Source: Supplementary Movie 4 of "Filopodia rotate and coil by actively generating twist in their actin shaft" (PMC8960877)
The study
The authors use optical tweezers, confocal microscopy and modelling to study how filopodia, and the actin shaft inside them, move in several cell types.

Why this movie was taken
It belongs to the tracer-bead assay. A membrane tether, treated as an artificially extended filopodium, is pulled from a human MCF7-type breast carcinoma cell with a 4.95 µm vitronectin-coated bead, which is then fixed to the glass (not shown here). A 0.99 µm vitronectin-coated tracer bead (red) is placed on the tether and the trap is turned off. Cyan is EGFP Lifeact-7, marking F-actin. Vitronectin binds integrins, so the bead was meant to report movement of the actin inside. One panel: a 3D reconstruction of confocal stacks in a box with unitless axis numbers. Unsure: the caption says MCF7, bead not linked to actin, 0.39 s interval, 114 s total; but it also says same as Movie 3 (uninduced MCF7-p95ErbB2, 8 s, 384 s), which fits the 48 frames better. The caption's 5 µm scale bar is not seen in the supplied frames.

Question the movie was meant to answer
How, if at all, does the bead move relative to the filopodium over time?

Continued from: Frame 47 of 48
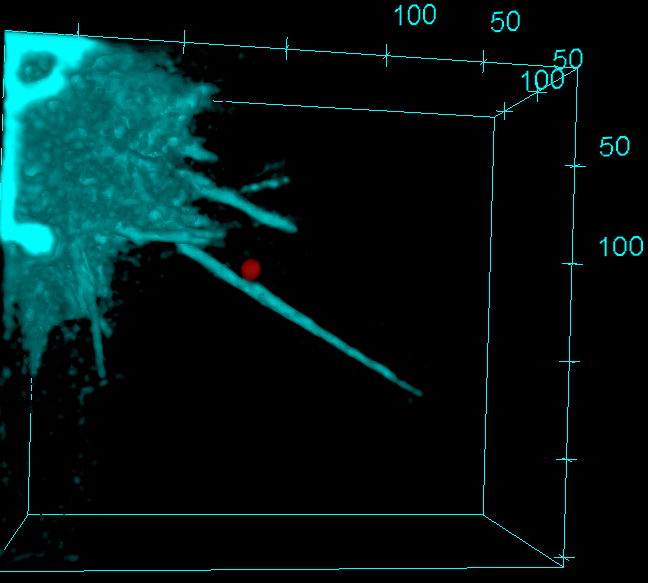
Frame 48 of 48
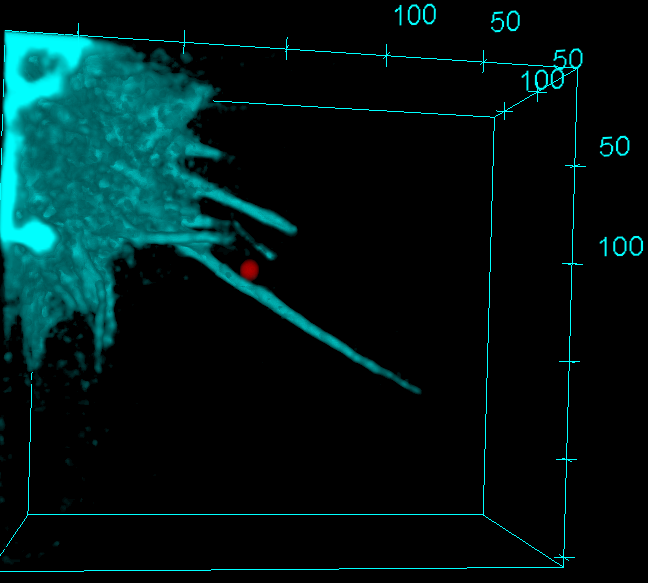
The tracer bead pauses on the flank facing the forked protrusion, still against the actin shaft. It shifts cellward by no more than a small fraction of its diameter, and the actin end holds its place. One 8 s step without turning matches earlier pauses and does not mean the core has stopped, since a compliant or slipping integrin link could hold the bead back.

Beside it, the side branch pointing away from the tether disappears, and a thin branch appears on the near side of the longer protrusion, its tip close to the bead. This may be one branch swung across within 8 s, though two branches tilting in and out of view would look alike. Across the tether, the slender protrusion now shows two parallel strands.

Over the whole movie, the bead circles the tether repeatedly in one apparent sense while moving cellward, and the actin end persists. That combination best fits an actin core that twists as it flows inward, coupled unevenly to the bead. Lifeact alone cannot show the core turning, so the twist is inferred from the bead.

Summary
A carcinoma cell holds a pulled membrane tether filled with actin, making it an artificial filopodium. The companion movie of the same recording shows the actin reaching the large holding bead. Filopodial actin generally assembles at the tip and flows cellward; here the shaft also appears to twist, with integrins probably passing both motions to the vitronectin-coated bead. At 8 s per frame (about 376 s), the bead circles the tether between eight and nine times in one apparent sense, mostly in 25-65 s per turn and about 42 s on average. One faster circuit, frames 21-23, is less certain.

The bead also moves about four bead diameters (roughly 4 µm) cellward, near 10 nm/s. The tether's actin end retreats by less than one diameter, and the stretch of actin between bead and end lengthens by over three. From about frame 19 the outer shaft thins, by frame 25 it has a gap, and by frame 29 it refills to about 60% of its early signal. The thin spot left behind drifts cellward about as fast as the bead. This fits retrograde flow with uneven tip assembly. The shaft bows as the bead circles, then straightens. Neighbouring protrusions pivot, bend, touch and separate throughout. In the last frames, the bead pauses beside the shaft.

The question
Largely answered: the bead circles the tether repeatedly while moving cellward, so its path is roughly helical. The turning is clearest where the shaft covers the bead during passage behind: frames 15-17, 26-31 and 38-41. The cellward movement shows clearly in frames 1, 9, 21, 36 and 48, and the moving thin spot in frames 25-31.

Front crossings are inferred, and sampling every 8 s could miss brief reversals. Actin flow has one brief mark in the shaft, but its twist is inferred from the bead. Membrane drag remains possible, but random wandering explains the repeated order poorly. The frames match Movie 3's one by one, so that caption's cell (uninduced MCF7-p95ErbB2) and 8 s interval apply; the behaviour does not fit this caption's uncoupled bead.

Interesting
1. The bead advances only about half a micrometre per turn. As drawn, it turns clockwise seen from the tip, but Movie 3's caption says counterclockwise, so the reconstruction's depth may be mirrored; the numbered box axes are not a right-handed set. Counterclockwise turning with cellward travel is a left-handed path, like that of neuronal growth cone filopodia, where base-tethered myosin V was proposed as the motor (PMC5736583). I am fairly sure of the single sense, unsure of the handedness from these frames alone. Test: track many tethers with calibrated depth, then inhibit myosins or formins.

2. The bead pauses, then jumps, as in frames 31-36 and 41-47. Integrin links may stretch, slip and re-engage, or the core itself may turn unevenly. I am moderately sure of the uneven pace, unsure of its cause. Its net speed is about a third of the 31 nm/s retrograde movement of myosin X patches in bead-pulled HeLa filopodia (PMC6689027), so flow rate may differ between cells. Test: image faster, follow photobleached actin marks beside the bead, and deplete talin.

3. Several natural protrusions sweep and bend as the tether's bead turns, so twisting forces may act at many bases, letting the cell probe its surroundings. I am confident they move but unsure they spin, since tilting or cortical motion could look similar. Test: put tracer beads on unpulled filopodia and compare rotation before and after myosin inhibition.

